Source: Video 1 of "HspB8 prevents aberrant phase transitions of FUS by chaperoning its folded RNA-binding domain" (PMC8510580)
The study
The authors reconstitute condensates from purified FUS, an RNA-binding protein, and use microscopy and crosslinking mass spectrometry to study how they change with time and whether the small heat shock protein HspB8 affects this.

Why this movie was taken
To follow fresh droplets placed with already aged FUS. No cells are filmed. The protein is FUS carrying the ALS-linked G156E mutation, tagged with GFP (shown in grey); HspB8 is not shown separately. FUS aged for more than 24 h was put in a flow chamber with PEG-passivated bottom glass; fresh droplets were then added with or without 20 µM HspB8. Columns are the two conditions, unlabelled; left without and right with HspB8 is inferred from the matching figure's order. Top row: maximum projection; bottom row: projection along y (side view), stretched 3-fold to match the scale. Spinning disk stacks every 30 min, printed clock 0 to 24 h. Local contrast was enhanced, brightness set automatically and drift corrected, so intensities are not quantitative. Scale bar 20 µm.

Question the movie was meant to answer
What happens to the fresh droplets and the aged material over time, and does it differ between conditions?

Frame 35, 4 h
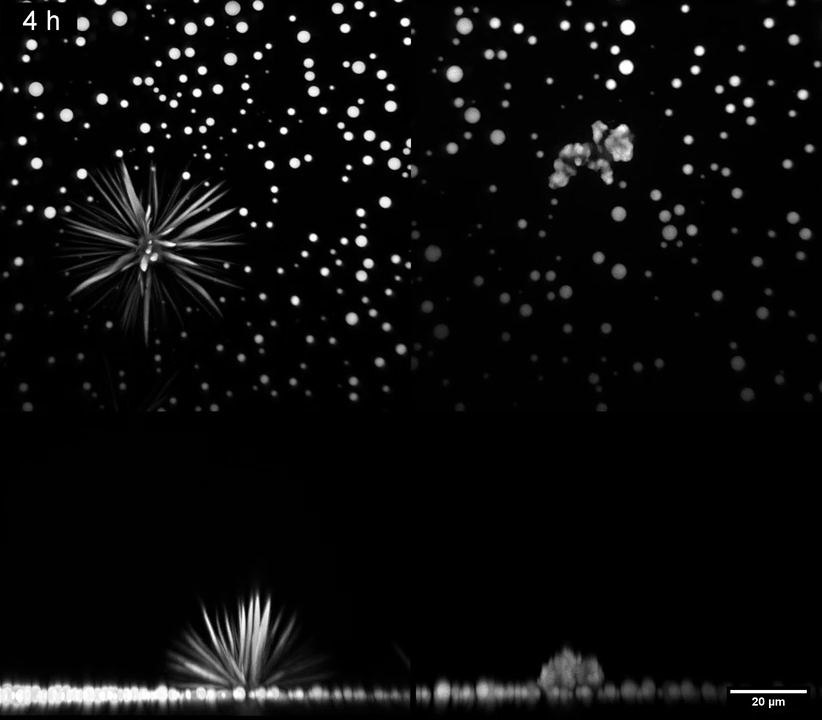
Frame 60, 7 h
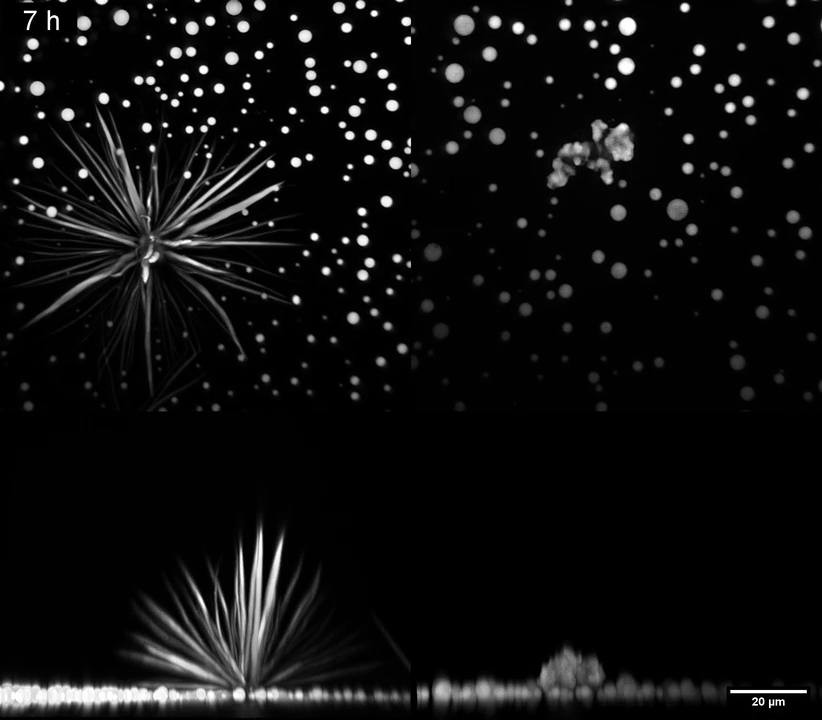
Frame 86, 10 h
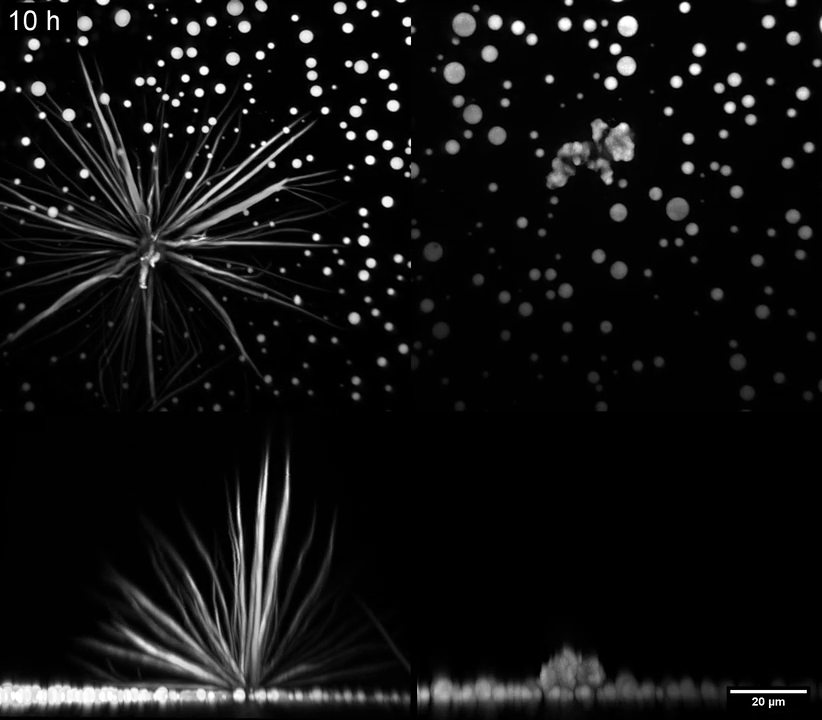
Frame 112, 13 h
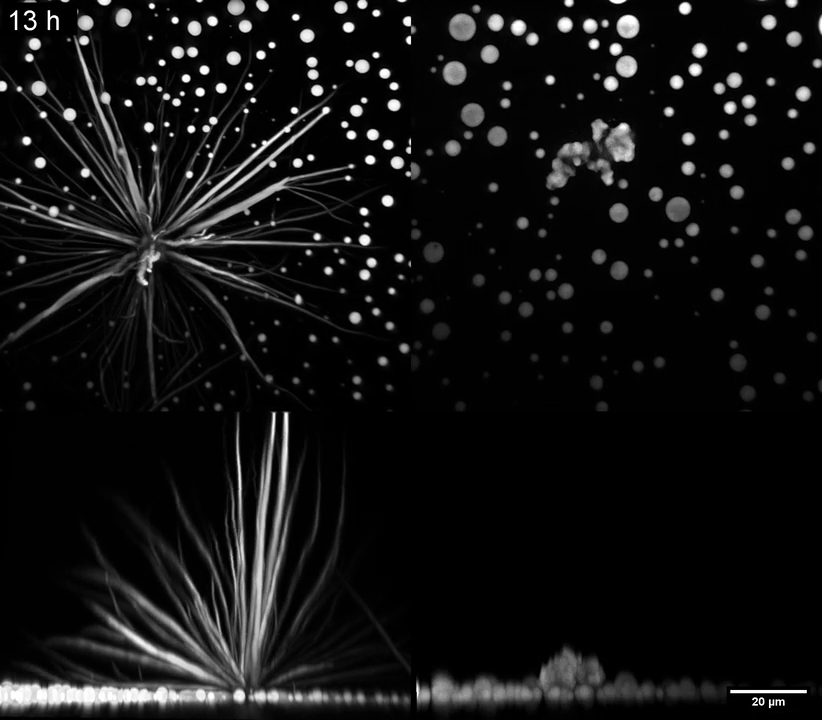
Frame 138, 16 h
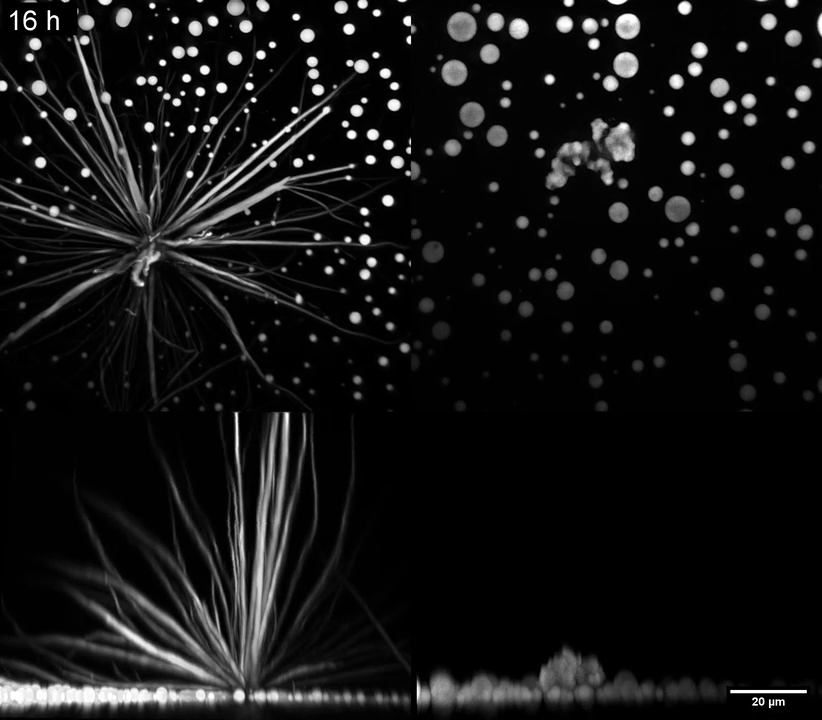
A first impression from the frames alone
Droplets with HspB8 enlarge slowly for many hours without needing fusion, and unevenly across the field. Seen: isolated droplets as well as fused ones widen, mainly between about 4 and 16 h, and the side view shows a thicker droplet layer at the faster-growing edge. Most small droplets also widen rather than vanish, which is not the pattern of simple ripening, where small droplets feed large ones. Inference: simple partitioning of a small chaperone should equilibrate much faster than this, so a slow process is implied. Candidates are uptake of FUS released from elsewhere in the chamber, slow swelling as chaperone binding changes the internal network, or a drift in salt or temperature. The unevenness suggests a source or gradient outside the field. Distant droplets without HspB8 do not show this growth, but there the starburst is a competing sink.

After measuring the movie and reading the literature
Chaperone-treated FUS droplets keep growing without merging
In the one field inferred to contain the chaperone HspB8, 77 of 84 FUS droplets that never merged grew over a day, most near the upper edge, apparently by taking in protein from outside the imaged droplet layer.

The experiments that would settle cause could not be run: there is one field per condition, no second movie, no fixed-exposure intensity, and no HspB8 field without aged FUS. What follows describes one field inferred to contain HspB8.

In that field, FUS droplets grow for a day without needing to merge. Of 84 fusion-free droplets, 77 grew by more than 5%, 5 were flat and 2 shrank; median radius rose 1.39-fold, about 70% of the gain between 4 and 16 h. In the left field, 78 of 117 shrank, although 22 grew, mainly near the top.

The growth is physical. It survives threshold and display changes. In most of eight pairs that later fused, centres barely moved while the gap closed by growth, though two pairs changed little. Near the top edge the layer doubles in height, so spreading is unlikely there; lower down layer height is unchanged. Volume after fusion is a median 1.3 times that before, so sizes are imperfect.

The material probably comes from outside the imaged layer. Field volume rises from 849 to 4502 µm3, while all small droplets held 62 µm3. Of 37 well-resolved droplets, 36 gain total signal and all are brighter than dilution would leave them. This favours uptake, with two cautions: contrast was locally enhanced, and cores dim more in droplets that grow more. On the left, fibres look like the competing sink. Why uptake takes hours is unexplained; the size scaling is not that of diffusion-limited growth.

The gradient is seen (2.00 at top, 1.28 at bottom), but its cause is untested. Diffusion over 100 µm should erase a dissolved gradient in minutes unless it is maintained (inference), which weakens the first reader's outside source without excluding it. Growth and brightness gradients run parallel in both fields, raising an imaging-light effect, but among resolved droplets the link is weak on the right and absent on the left. I keep it as unlikely.

The paper plots the doubling of droplet area in Fig 3G without discussing it. Its snapshots without aged seeds point both ways. The nearest phenomenon I opened is enzyme-fed coacervate growth without ripening. What remains new is modest: the published area curve reflects growth of individual droplets rather than merging, and it is uneven across the field.

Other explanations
1. Constant-content swelling: about 10% as the main cause. For: size scaling, and core brightness falling with growth (rho -0.50). Against: 37 of 37 growers are brighter than dilution predicts, on non-quantitative brightness.

2. Ripening or fusion within the field: <3%. Against: volume budget, only 2 of 84 shrinking, gaps closing by growth.

3. Spreading on glass: <5% near the top, where height doubles. Less well excluded lower down, where layer height does not change.

4. Display or threshold artefact for the growth itself: <3%. It can distort the gradient's size.

5. Evaporation, cooling or salt drift as the reason the reservoir releases FUS: about 25%, overlapping with the best explanation; untested. No sealing or temperature detail for this assay in the passages read.

6. Gradient from a nearby source or sink: about 40% for the gradient only; untested. Fibres enter the left field from below; nothing comparable is visible on the right.

7. Gradient from imaging light: about 10-15%. For: growth and brightness gradients nearly parallel (right 77 [67-84] vs 85 [79-92] degrees; left 69 [61-77] vs 62 [51-74]). Against: at matched position and size the link is strong only when small droplets, whose brightness depends on size, are included (rho 0.62, n=84). In resolved droplets it is weak (0.34, p=0.04, n=37; unsaturated 0.34, p=0.055, n=33). On the left it is absent (-0.18, p=0.054, n=117; 0.15, p=0.27, n=57; 0.38, p=0.10, n=20).

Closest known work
- PMC8510580 (source, opened), nearest for the data: Fig 3G plots the rise in total droplet area. New here: per-droplet growth without fusion (77 of 84), the volume budget and the spatial gradient.
- PMC8217494 (opened), nearest for the phenomenon: individually tracked coacervate droplets grow as new material is made enzymatically, without Ostwald ripening. Same: growth by added material, not fusion. Differs: known fuel, about an hour, radius squared linear in time; here no known fuel, a day, steeper size scaling.
- PMC12291466 (opened): PopZ condensates grow slowly by neither ripening nor coalescence; assigned to self-regulated aggregation, no chaperone or gradient.
- PMC11258780 (opened): laser pulses gel dye-loaded spidroin condensates and raise dye partitioning; no slow enlargement.
- PMC8510577 (opened): commentary on the source; passages returned do not mention enlargement.
- PMC11288893, PMC5927716 (search results only, not opened): FUS droplet ageing and chaperone modulation.

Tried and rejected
- First segmentation script gave no output; rewritten.
- Fusion as driver: fusion-free tracks. Threshold, saturation and gamma: checks. Spreading: side view.
- Aged aggregate as local source: weak effect on the right (t=2.2). Crowding: none (t=-0.7).
- Brightness replacing position and size as predictor (t=6.4): I first leaned on this. It weakens in resolved droplets and fails on the left, so the light reading was lowered.
- Bright rims and dim centres in large late droplets, and apparent aggregate area growth (1854 -> 2486 px): not interpreted, since CLAHE and adjoining droplets could cause them.
- Searches for light-driven condensate growth: no direct match.

